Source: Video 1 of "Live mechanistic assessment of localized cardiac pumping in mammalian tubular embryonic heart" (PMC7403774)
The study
The authors image the beating, valveless heart of live wild-type CD-1 mouse embryos at embryonic day 9.25, cultured at 37°C with 5% CO2, and develop a way to relate heart wall movements to blood flow in chosen regions.

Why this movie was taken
It is the overview of the whole heart before specific regions are analysed. Label-free optical coherence tomography (OCT), en face view, single panel. Grey is structural OCT intensity; colour (cyan, magenta) is Doppler blood flow, which senses only the velocity component along the imaging beam. Which direction each colour stands for is not stated. The 4D data were synchronised after acquisition to a 100 Hz volume rate (10 ms steps). The clock runs from 0 to 0.550 s; the file has 329 frames but about 56 distinct ones, so the sequence probably repeats. Scale bar 120 µm. Heart regions are not labelled in the frames.

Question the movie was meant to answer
How do the heart walls and inner lumen move during the heartbeat, and where and when is blood flow detected?

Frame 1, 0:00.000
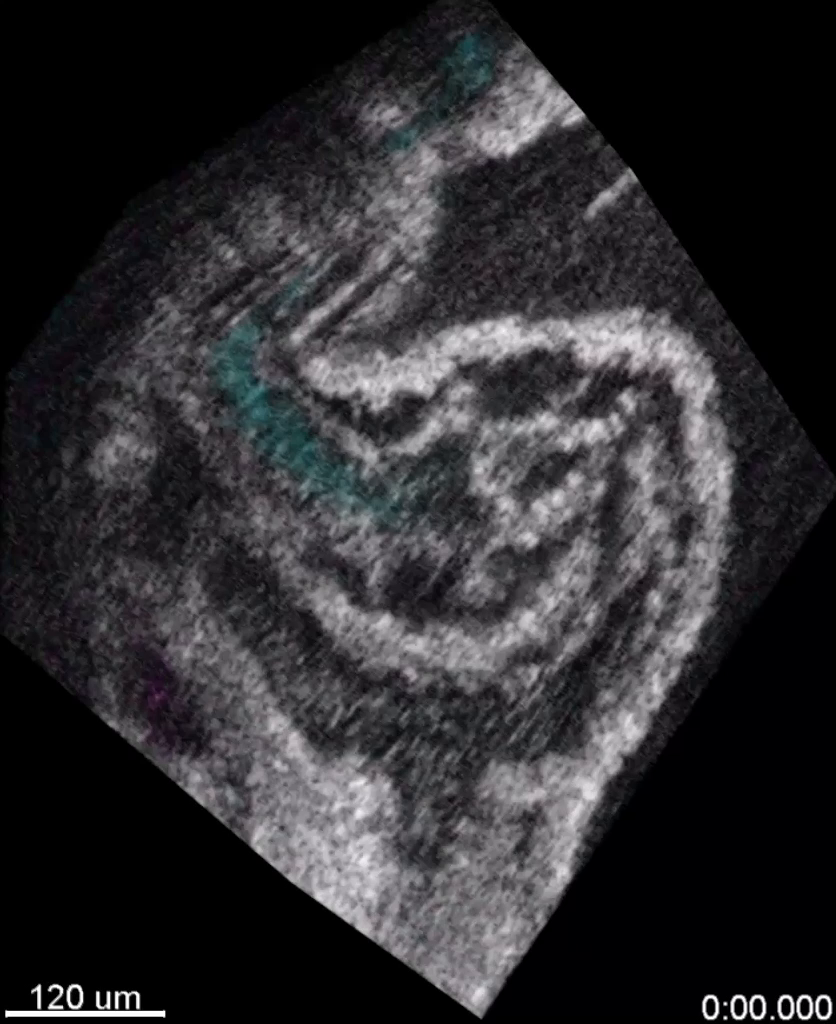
The mouse heart at E9.25 is a looped, valveless tube that already drives the circulation. Its bright outer wall is most likely myocardium, the contracting layer. Inside it lies a thinner, folded lining, probably endocardium, which encloses the blood. The dark space between the two fits cardiac jelly, the compliant extracellular matrix that, in other embryonic hearts, helps a modest myocardial shortening to close the lumen. In such hearts, contraction starts near the inflow and spreads toward the outflow, with slow conduction and swelling cushions limiting backflow. Whether each segment pushes blood onward, draws it in or simply conveys it is what this study probes, by relating wall motion to local flow.

At this moment, blood is moving through a curved channel that runs from the loop's interior along its inner bend, and in a smaller vessel-like region in the tissue beyond. A faint Doppler signal of the opposite sign lies in the tissue on the far side. The endocardium looks folded in the chamber, which suggests a partly emptied lumen, but one frame cannot separate ejection from filling. Silent segments may still carry blood moving across the beam.

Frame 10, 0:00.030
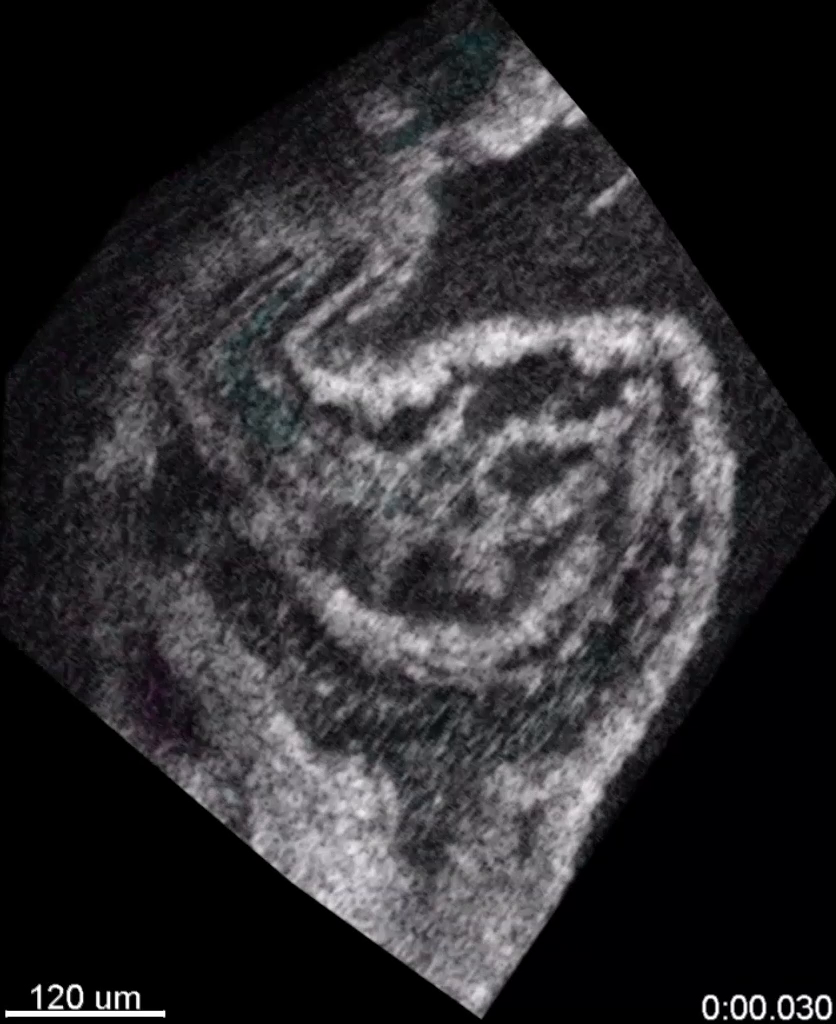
The pulse of blood through the inner-bend channel is dying away. Within 30 ms the Doppler signal fades and is lost first from the chamber end, leaving a weak remnant around the bend. The vessel-like region beyond dims over the same interval, so both probably carry parts of one pressure pulse, although a continuous connection is not visible here.

At the chamber end, the endocardial lining and grey, textured material now occupy much of the space where flow was detected. The opposing myocardial walls near the exit draw only about 7 µm closer, so the lumen closes far more than the outer tube shrinks. That fits a lumen closing on itself, with cardiac jelly filling the space between wall and lining as the blood leaves. The narrowing makes this more likely the tail of ejection than waning filling, with the trailing part of the pulse clearing the chamber first. The sign's direction is unknown, and slow or cross-beam flow could persist unseen. The opposite-sign flow in the far tissue is weaker but still present, so it has not reversed. A faint signal is also rising in the compartment beyond the curved inner wall, before the ejection pulse has gone.

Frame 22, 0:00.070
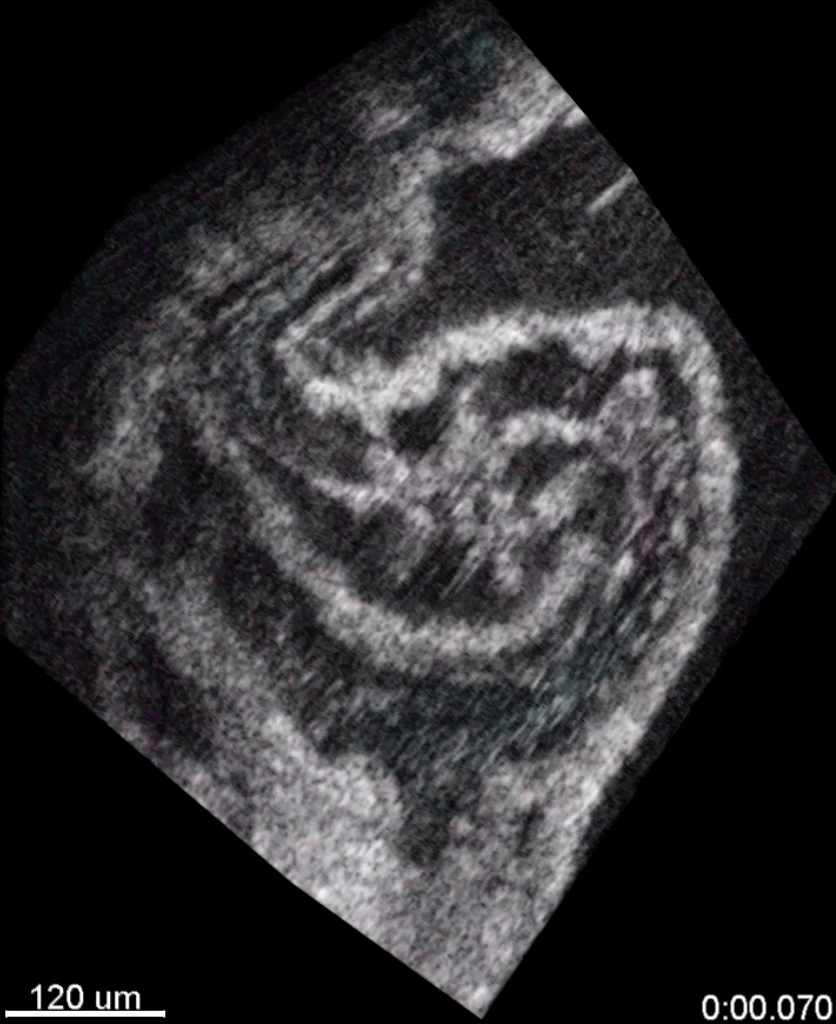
The chamber next to the inner bend keeps narrowing while blood flow builds in another part of the loop. Near the bend, the endocardial lining gathers into a thin bright strand, with dark pockets widening between it and the myocardium, and the chamber's walls there approach by roughly another 10 µm. This fits the lumen closing and jelly-filled spaces opening as the lining draws away. The grey textured material is therefore more likely blood and folded lining than jelly. Farther from the exit, the upper myocardium already starts to move back outward by 4–8 µm, so relaxation probably begins on that side while the exit end still contracts.

The inner-bend flow fades to almost nothing by 0:00.070 and the opposite-sign signal in the far tissue has nearly gone, but the vessel-like region beyond stays faintly positive. Meanwhile the Doppler signal in the streaky, probably blood-filled compartment beyond the curved inner wall, already faint at 0:00.030, strengthens. The two phases overlap, but the regions peak at different times, as expected if contraction travels along the tube. The new flow could be blood displaced from the closing chamber or separate filling of that compartment. This plane does not show which, and the matching sign does not prove a shared route.

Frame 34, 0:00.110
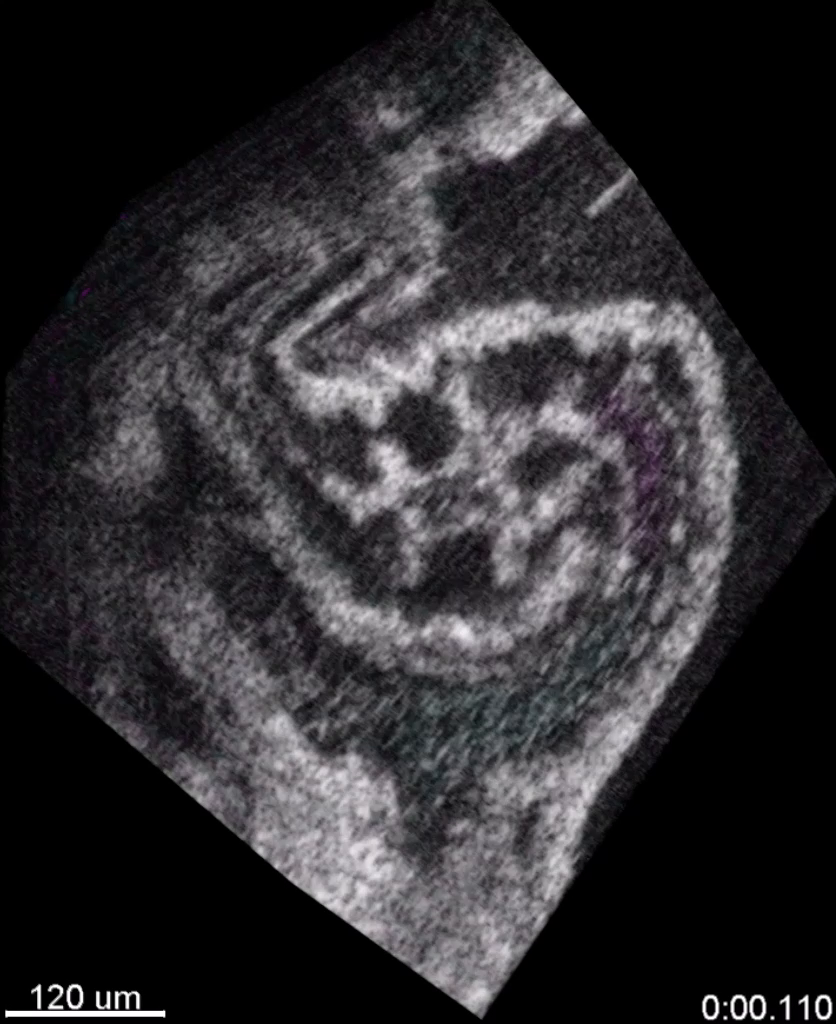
Blood is now moving along the loop's outer bend while the emptied chamber passes its most collapsed state and starts to relax. A Doppler signal of opposite sign to that in the lower compartment grows steadily, from a trace at 0:00.070 to a continuous curved band beside the outer wall. The lower compartment's signal also strengthens slightly. Streaky, blood-like texture links the two regions, with little signal between them. This fits one stream rounding the bend, its beam-directed component passing through zero and changing sign. Two streams converging or diverging would look similar.

In the chamber, the streaks fade and the lining sharpens into a network of strands reaching toward the myocardium, separated by dark, probably jelly-filled pockets. The strands are probably endocardium tethered to the wall, perhaps at early trabeculae.

The outer wall right beside the new flow barely moves, but the chamber's upper myocardium springs back outward by about 5 µm. The outer wall of the lower compartment has moved inward by only 2–3 µm. The stream therefore starts as the chamber relaxes, so recoil or suction could help to draw it in, though contraction outside this plane could also drive it.

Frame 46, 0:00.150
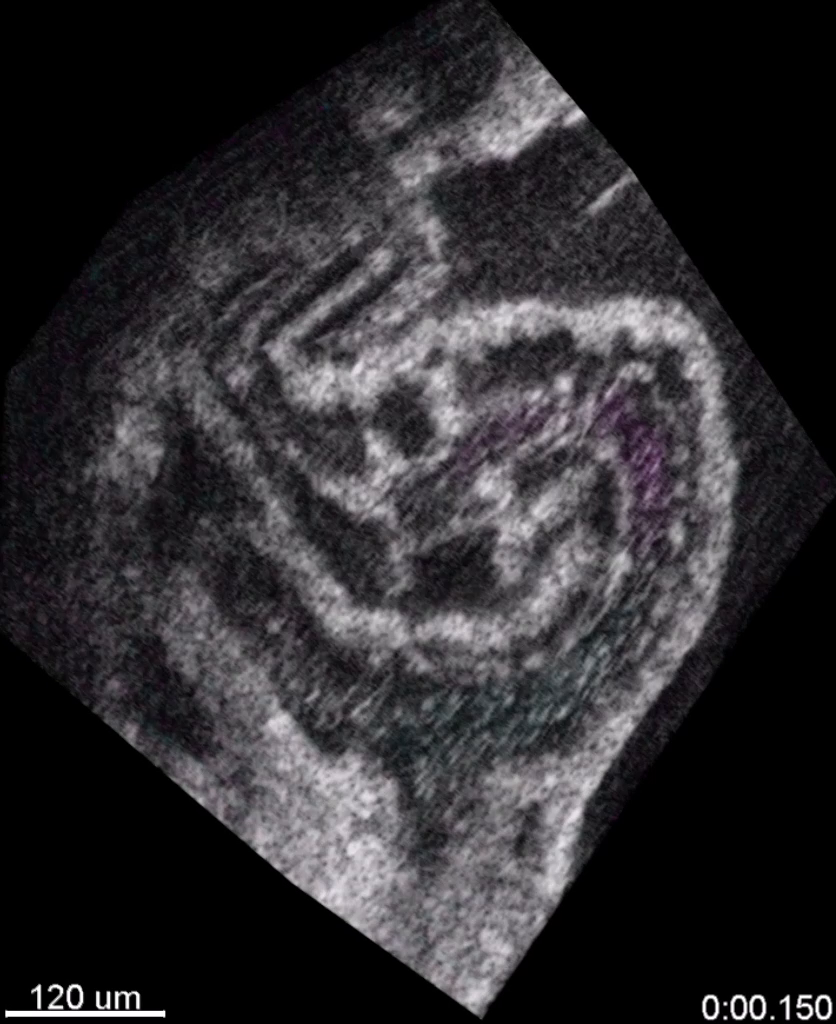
The chamber has begun to refill, with blood apparently entering from the outer bend. The bend's Doppler signal strengthens first. Blood-like streaks then spread between the endocardial strands, and from about 0:00.130 a same-sign signal appears there, growing by 0:00.150 into a slanting channel leading into the chamber. The strands part along it, and the jelly-like pocket beneath the nearby myocardium flattens, as expected if incoming blood pushes the lining outward and deforms the soft matrix.

Flow has now appeared successively in the lower compartment, the bend and the chamber. This favours one stream rounding the bend over two converging ones, although Doppler onset also depends on speed and beam angle. The inner-bend channel stays silent, so this phase is distinct from the earlier pulse there, which was more likely ejection.

The chamber's myocardium also yields: its upper wall moves outward by a further 2–3 µm, and near the exit the opposing walls separate by about 10 µm. At the same time the outer wall of the lower compartment starts to move inward, by up to about 6 µm. Upstream contraction and chamber relaxation therefore overlap, so blood may be both pushed from behind and drawn in ahead.

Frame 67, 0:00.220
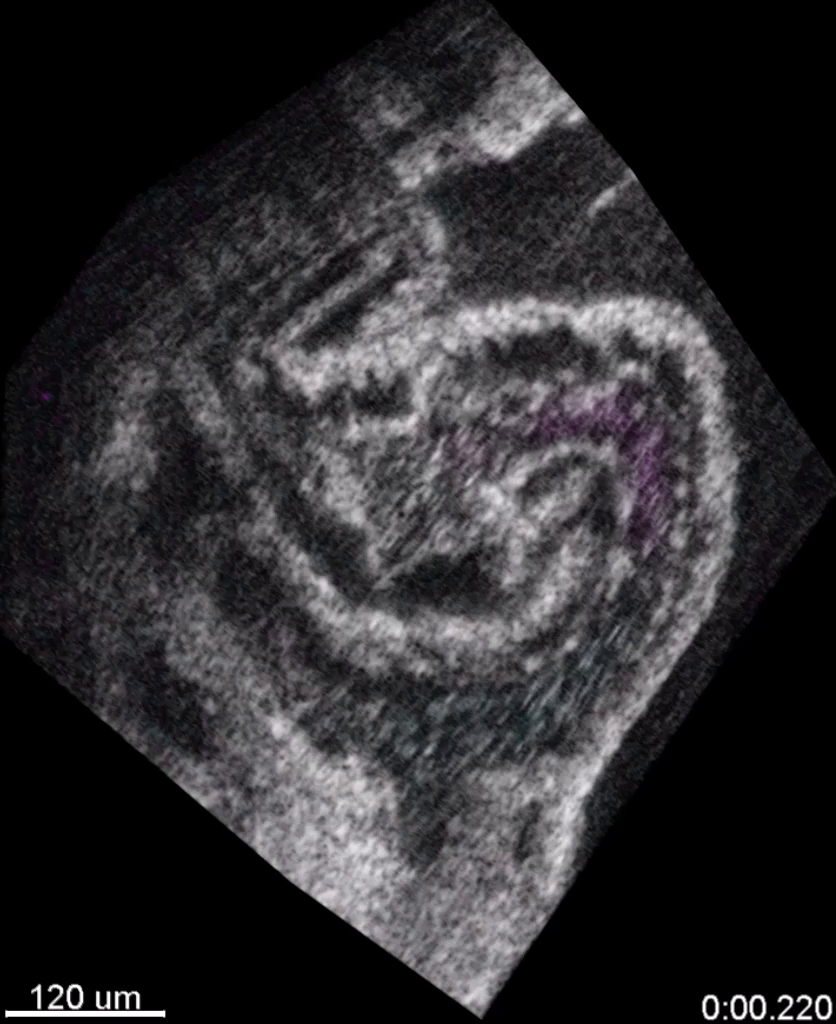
The chamber is now filling properly: blood entering from the outer bend inflates the endocardial lumen. From about 0:00.170, streaky blood texture spreads from the inlet channel deep into the chamber. The strands are pushed apart into a continuous lining, and the jelly-like pockets near the upper myocardium and at the chamber floor flatten. The myocardium widens as well: near the exit its opposing walls separate by about 17 µm, though less elsewhere. Filling therefore combines wall expansion with displacement of jelly, and jelly could also shift out of plane.

The inlet's Doppler signal joins the bend's into one curved band by about 0:00.160, strengthening the case for a single stream. The band keeps its reach into the chamber through 0:00.220; it looks patchy there in the last step, probably because blood spreads into a wider space and turns across the beam.

The lower compartment still supplies flow while its outer wall keeps moving inward, by a few micrometres in this interval, as expected if it is contracting slowly. The inner-bend channel remains silent, so filling continues without detectable ejection there.

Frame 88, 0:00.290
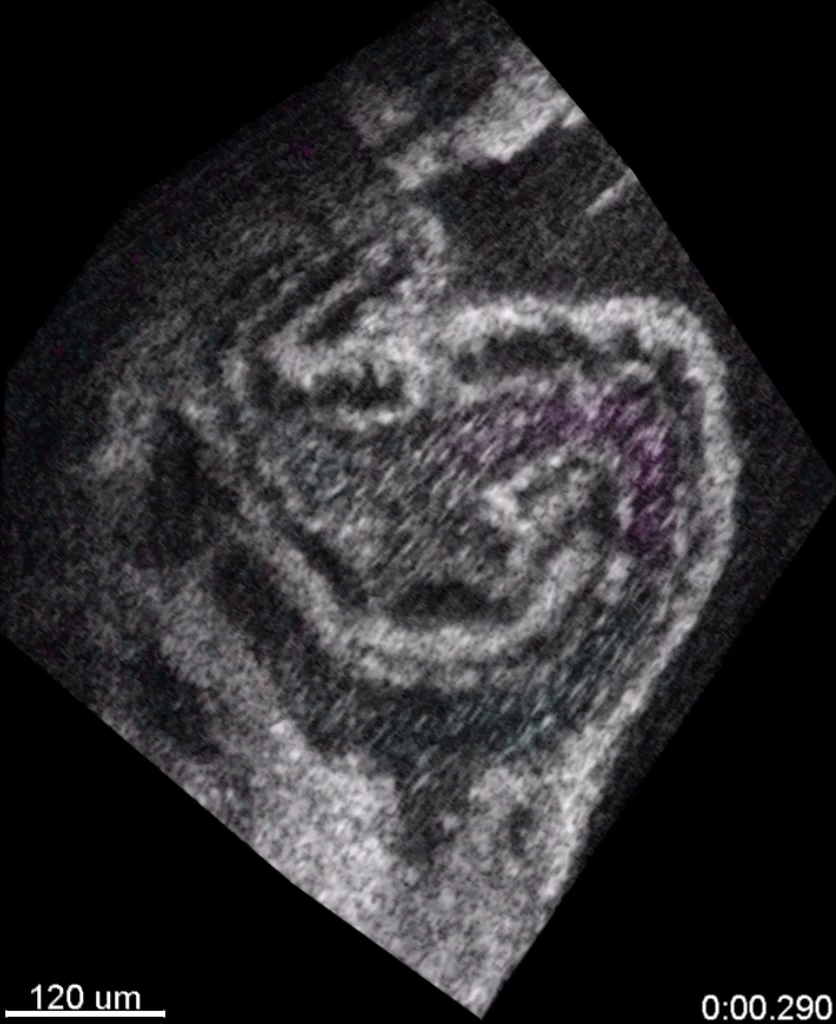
The chamber's endocardial lumen keeps filling, and blood now reaches the end farthest from the inlet. Streaky blood texture replaces the folded lining there, and the remaining strands are pressed back toward the myocardium. The jelly-filled pockets along the floor and far side thin progressively as the lumen rounds out. The chamber's walls near the exit spread by another 19 µm or so, partly because the floor bows outward toward the lower compartment, so both myocardium and jelly yield to the incoming blood.

The bend and lower compartment carry flow throughout, which indicates a sustained supply. The compartment's outer wall reaches its most inward position by about 0:00.280, 14–18 µm in from where it started, and begins to move back. This is direct evidence that the segment upstream contracts while the chamber fills.

From about 0:00.260, a faint signal of opposite sign to the inlet flow appears at the far end and persists. Blood there is probably turning relative to the beam, either swirling in the widened lumen or starting toward the exit. Because the lumen is still expanding and no strong inner-bend pulse has returned, this is not clear evidence of ejection.

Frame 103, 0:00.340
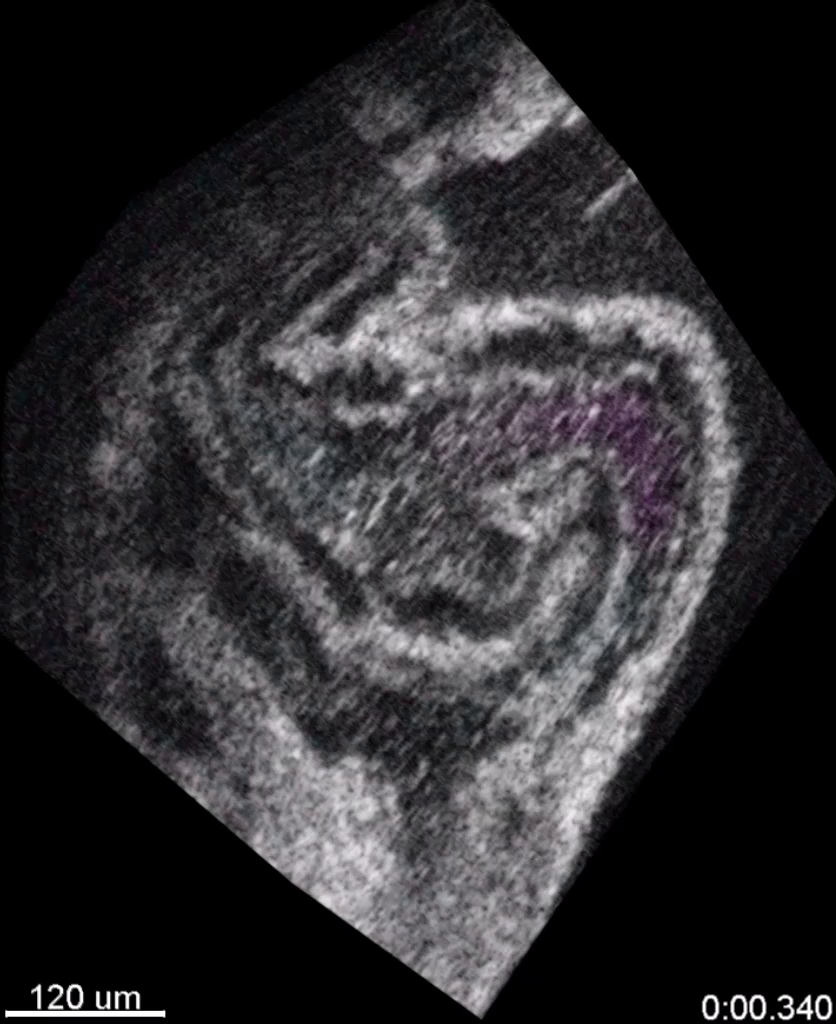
The passage linking the lower compartment to the bend is narrowing, and its contraction probably now helps push blood into the chamber. From about 0:00.310, flow fades across the body of the lower compartment but strengthens briefly in a shrinking channel beside the outer wall. Bright tissue then thickens and closes in around that channel by 0:00.340, as expected if a contraction is sweeping toward the bend and the trailing end loses its flow first. The outer wall moves with it: beside the lower compartment it springs back outward, while beside the passage it is pulled inward. That sequence makes a travelling contraction more likely than tissue merely entering the plane.

Flow in the bend and inlet rises to its strongest so far, so the chamber is receiving a late push even as its upstream source dwindles. This strengthens the case for upstream contraction driving late filling, without excluding suction. The sequence suggests an atrium or atrioventricular canal feeding a primitive ventricle, although the regions are unlabelled.

At the chamber's far end, the blood-filled lumen and its opposite-sign signal extend farther. The chamber has not visibly collapsed and its walls stay apart, so this probably remains filling or turning flow rather than established ejection.

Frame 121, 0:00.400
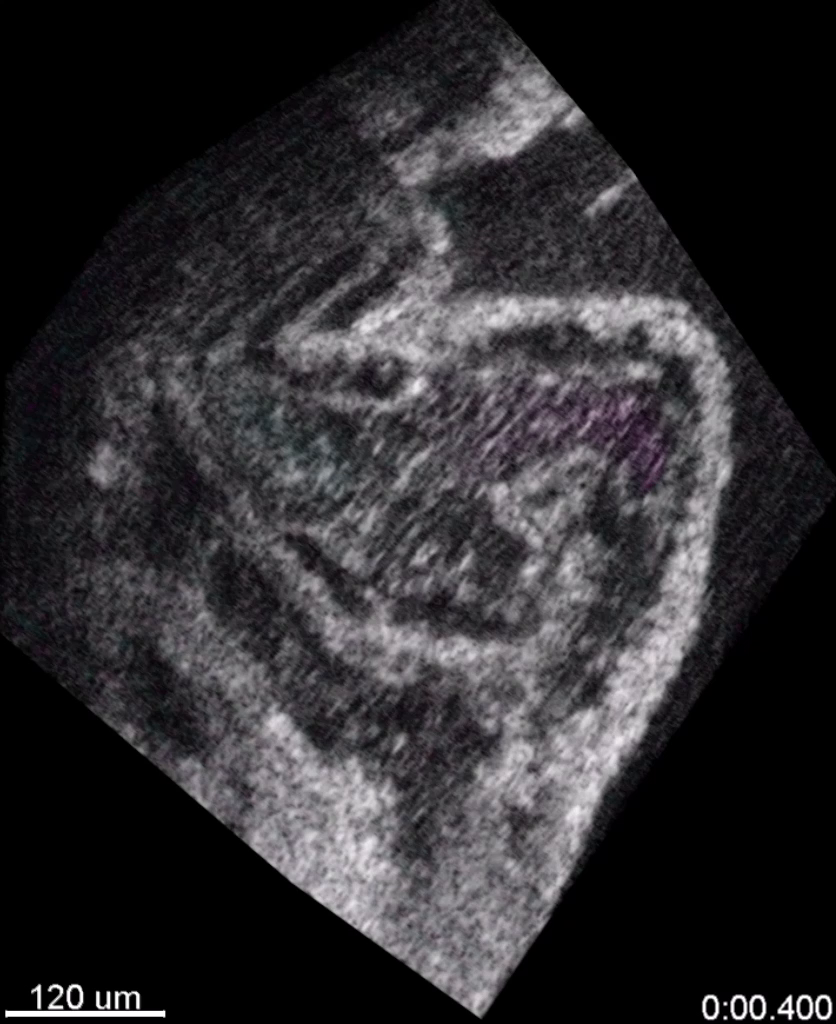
The contraction now appears to have emptied the passage below the bend, and the trailing end of the blood stream is moving on toward the chamber. The weak flow in the narrow channel beside the outer wall dims from about 0:00.360 and is essentially gone by 0:00.400. Its bright, streaky contents give way to darker space crossed briefly by a thin strand. That is probably collapsed endocardium with cardiac jelly filling in around it, as seen earlier in the emptied chamber, although slow blood could also look dark. The outer wall next to it is drawn inward by a further 7 µm, while the wall farther upstream relaxes outward, so this is real closure rather than tissue simply drifting through the plane.

At the bend, the Doppler band shortens from its upstream end, by about 40 µm, while still reaching the chamber inlet, which suggests the last blood is being pushed through rather than sucked back. The sign does not reverse, so no backflow is detected here.

The chamber stays inflated, with a faint turning flow at its far end that extends toward the tip of the inner bend, but the channel beyond shows no clear flow. It is probably nearing the end of filling, before ejection.

